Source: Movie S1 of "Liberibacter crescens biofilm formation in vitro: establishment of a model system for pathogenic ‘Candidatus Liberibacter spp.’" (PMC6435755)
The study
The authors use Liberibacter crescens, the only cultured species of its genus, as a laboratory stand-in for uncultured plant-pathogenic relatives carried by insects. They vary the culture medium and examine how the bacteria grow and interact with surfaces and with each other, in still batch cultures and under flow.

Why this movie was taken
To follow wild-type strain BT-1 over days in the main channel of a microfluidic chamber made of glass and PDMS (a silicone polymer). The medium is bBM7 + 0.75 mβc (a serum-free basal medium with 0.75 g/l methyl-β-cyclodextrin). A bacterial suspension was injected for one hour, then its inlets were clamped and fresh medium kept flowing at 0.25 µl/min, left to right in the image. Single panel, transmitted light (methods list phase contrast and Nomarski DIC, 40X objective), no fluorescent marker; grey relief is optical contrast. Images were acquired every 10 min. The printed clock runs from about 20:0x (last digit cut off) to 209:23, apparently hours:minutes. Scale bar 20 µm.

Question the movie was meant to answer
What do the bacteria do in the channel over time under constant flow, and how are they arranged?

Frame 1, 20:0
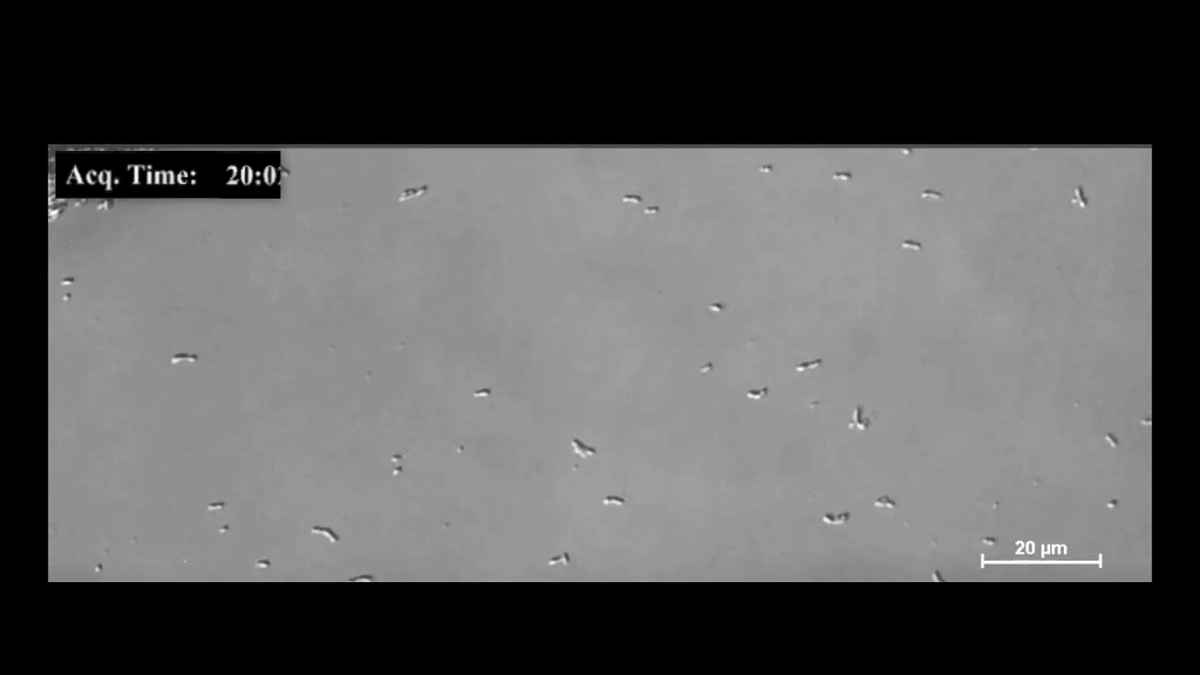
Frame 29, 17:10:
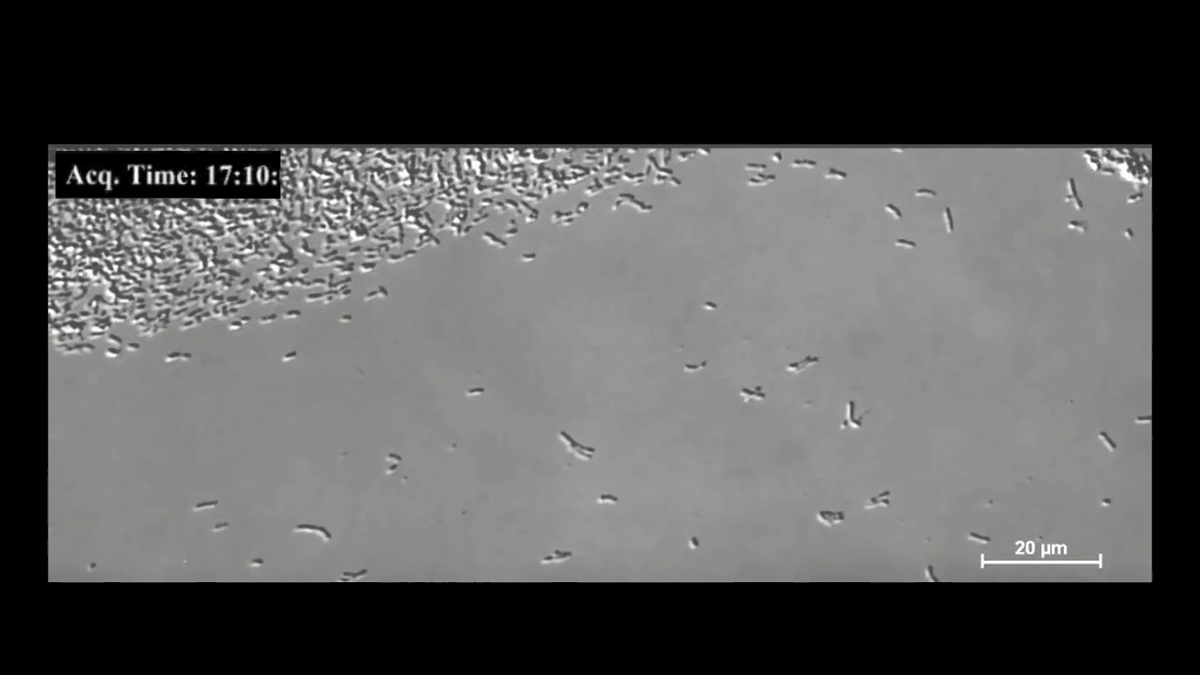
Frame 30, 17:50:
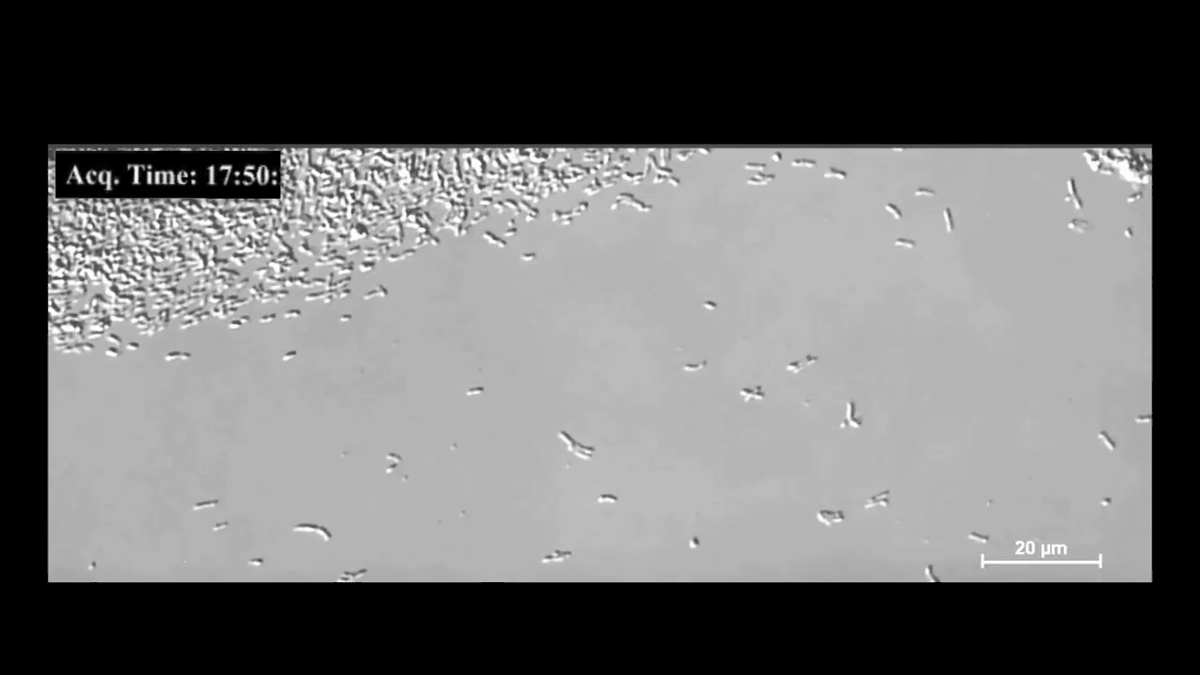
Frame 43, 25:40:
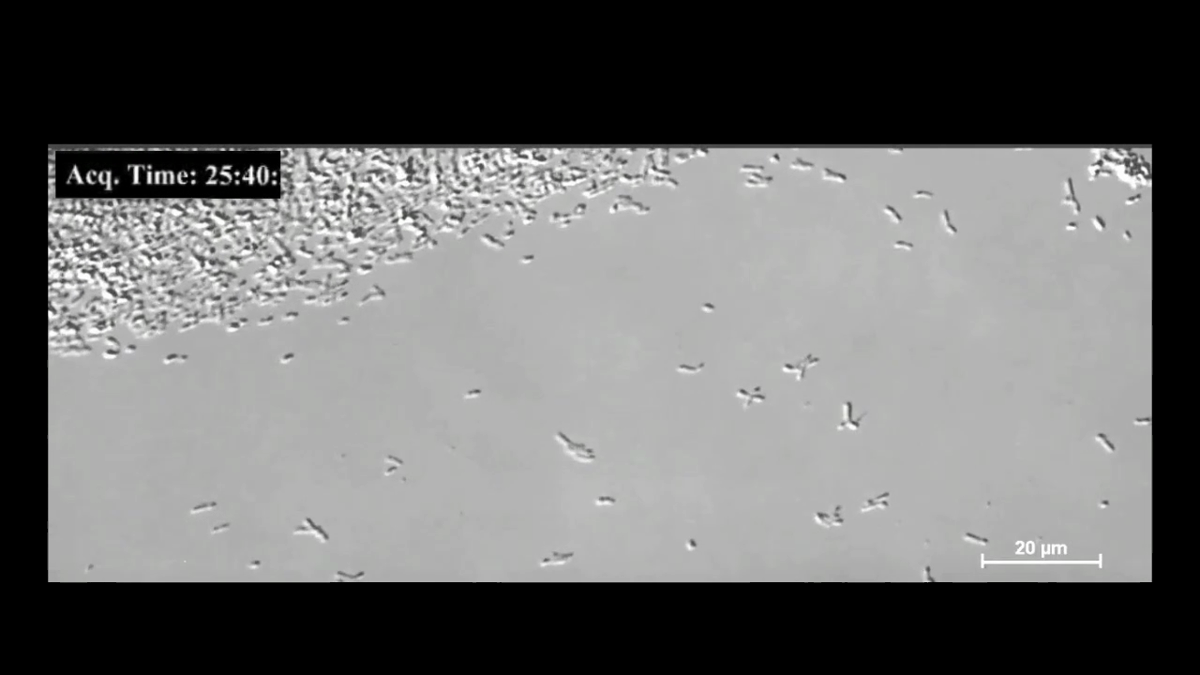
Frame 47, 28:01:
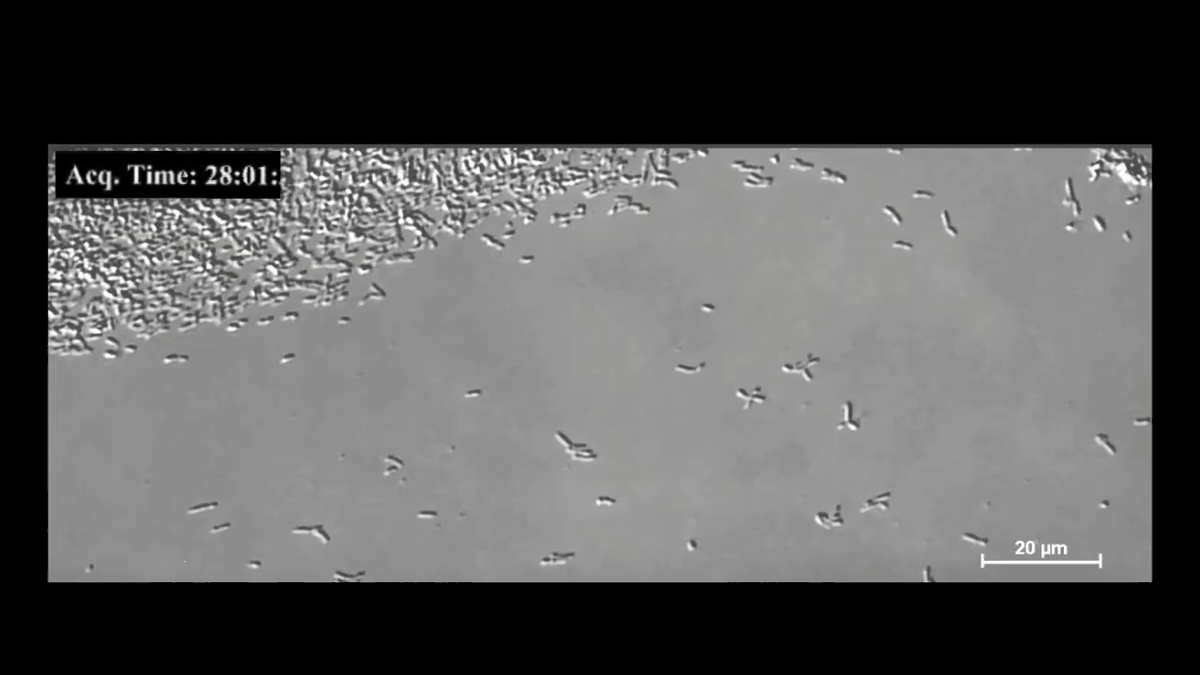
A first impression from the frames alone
Long-lived non-growing founders sit mainly in the lane beside the dense wedge. Several rods present from the start keep their place and length for days while founders deeper in the channel become colonies. The pair just outside the wedge stays unchanged until it is overtaken, and another lane rod persists to the end. The non-growers look spatially grouped, lying closer to the wedge than the founders that became stars and fans. Inferred: chance dormancy or death, a local inhibitory or depleted zone beside the dense population, or a cell that loses every daughter and so only appears not to grow. A rod that landed in the lane near 158 h grew and divided, which argues against a permanently inhibitory zone and favours a difference between cells or a zone that changes with time.

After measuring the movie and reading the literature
Some founder bacteria never grow, wherever they sit
In one channel, 15 of 37 scoreable first-attached bacteria did not grow while they could be followed, some at the edge of a crowd and some far from it, whereas 66 of 73 later arrivals grew, which suggests spent or dead cells from the starting culture; no stain was used, so that cause is untested.

No viability test exists for this channel, so why some founders do not grow is inference. What is seen is one field.

The first reader noticed rods that stay put and unchanged for days beside the dense wedge, and suspected that place matters. My own first analysis rejected the grouping too readily: it missed rods that attached in frames 3-10, and its wedge outline leaked along the image border. Both are corrected here.

Of 37 scoreable founders, 15 did not grow for as long as each could be followed. Two lasted the whole 208 h; others were buried by neighbours sooner, a few within 75-90 frames. The same measure shows growers doubling in 25-41 h in five cases and more slowly in two. Residents show no hidden elongation and loss of daughters, although one later arrival does exactly that, three times. Two residents changed: the pair at (132,214) turned lumpy and (484,115) shortened.

The grouping is partly real. Six of eight founders within 10 µm of the wedge were inert, against nine of 29 beyond (p=0.042, cut-off chosen afterwards). But distance as a rank is not significant (p=0.14), single rods alone show nothing (p=0.68), clustering is absent, and removing five rods at the wedge foot abolishes the trend (p=0.98). Eight of the 15 lie 25 µm or more away, among growing colonies. 'Mainly' is too strong; a local excess is fair.

The movie also tests place. Of 73 rods that landed later, 66 grew. Within 25 µm of the original wedge, 12 of 13 later arrivals grew where 7 of 11 founders had not (p=0.008); far from the wedge, founders also did worse than later arrivals (p=0.025). Cells of the wedge edge grow until they touch inert rods, and a newcomer grows while touching an inert founder. This argues against a lasting bad zone. It does not test the first 88 frames at the wedge foot, where no newcomer was tracked.

The likeliest source is the inoculum, from six-day plates. Six-day broth cells of this strain are reported 71% membrane-intact but only about 7% recoverable (PMC6803310). Later arrivals are probably offspring of growers, so preselected, and they were tracked for shorter times.

The passages read do not mention these rods, though Figure 8a shows some of them. Movie S2 cannot repeat the test. A metabolic and membrane stain, with inocula of different ages, would decide between dead, dormant and early inhibition. I score it as a sound but modest finding.

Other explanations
1. Local inhibitory or depleted zone beside the wedge, early or lasting: about 12%. For: 6 of 8 founders within 10 µm inert vs 9 of 29 beyond; 7 of 8 vs 7 of 21 at y>90 and 25 µm. Against: rank tests and clustering not significant except one borderline at p=0.0496; two founders 3 µm from the wedge, (333,150) and (582,54), grew; 12 of 13 later arrivals in that zone grew, but only from frame 88 on, so this excludes a lasting zone better than an early one.
2. Wedge foot received more bad cells, for instance dead inoculum deposited with the wedge in frames 2-8: a version of the best explanation that would give the local excess; inferred, no separate test.
3. Daughter loss mistaken for non-growth: under 3% for the residents measured (19, 27, 47; smooth traces), though real in newcomers (464,406), (542,97), (780,106).
4. Living dormant founders, within the intrinsic reading: about 25%; dead or irreversibly arrested about 55%. Undecidable here. No convincing waking.
5. Debris: about 5%, most likely for (47,424), 1.9 µm.
6. Frozen or repeated frames: rejected; no identical frames and neighbours grow in the same frames. Drift is small and corrected.

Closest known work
Nearest: PMC6803310 (opened): L. crescens BT-1 broth; membrane-intact, recoverable and 'viable but not culturable' fractions, recoverability about 7% of total by 6 days at 29-30 C. Same: a large part of a culture cannot resume growth. Left as new here: single attached founders followed for days under flow, 15 of 37 inert, against 7 of 73 later arrivals failing a crude growth test.
PMC4625966 (opened): Corynebacterium in microfluidics, non-growing cells separated into non-viable and metabolically active by dye; same kind of phenomenon, other species, with stain.
PMC6590827 (passages): L. crescens in the same medium and flow chambers; cells do not divide under a zinc compound, controls increase; no untreated inert founders in the passages read.
PMC8832773 (passages): osmotic stress and biofilm survival; no single-cell founders.
PMC6615863, PMC7738171 (abstracts only): founder heterogeneity in Pseudomonas; bimodal lag in E. coli.

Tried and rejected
First distance analysis withdrawn: incomplete founder list and a leaking wedge outline. A check's strong y>90 result (p=0.009 and 0.003) came from that outline; with a hand-drawn edge it is p=0.064 and 0.014. First late-arrival count 71/79 replaced by 66/73 with a different clean-glass filter. The eight exceptions of a check were viewed in a check and five re-measured in a check: (464,406), (780,106), (340,204) show elongation and shortening; (804,319) lengthens then shortens modestly; (998,278) cycles first and is then flat near 3.5 µm for about 35 frames, so a late pause is possible there. Waking of (1061,360) rejected as a second landing. Size: non-growers smaller (167 vs 232 px, p=0.047, original 30), confounded by clumps; every sure non-grower is a rod or rod pair, and most growers at start included clumps. A Fisher test with 3 assumed late non-growers is not used.

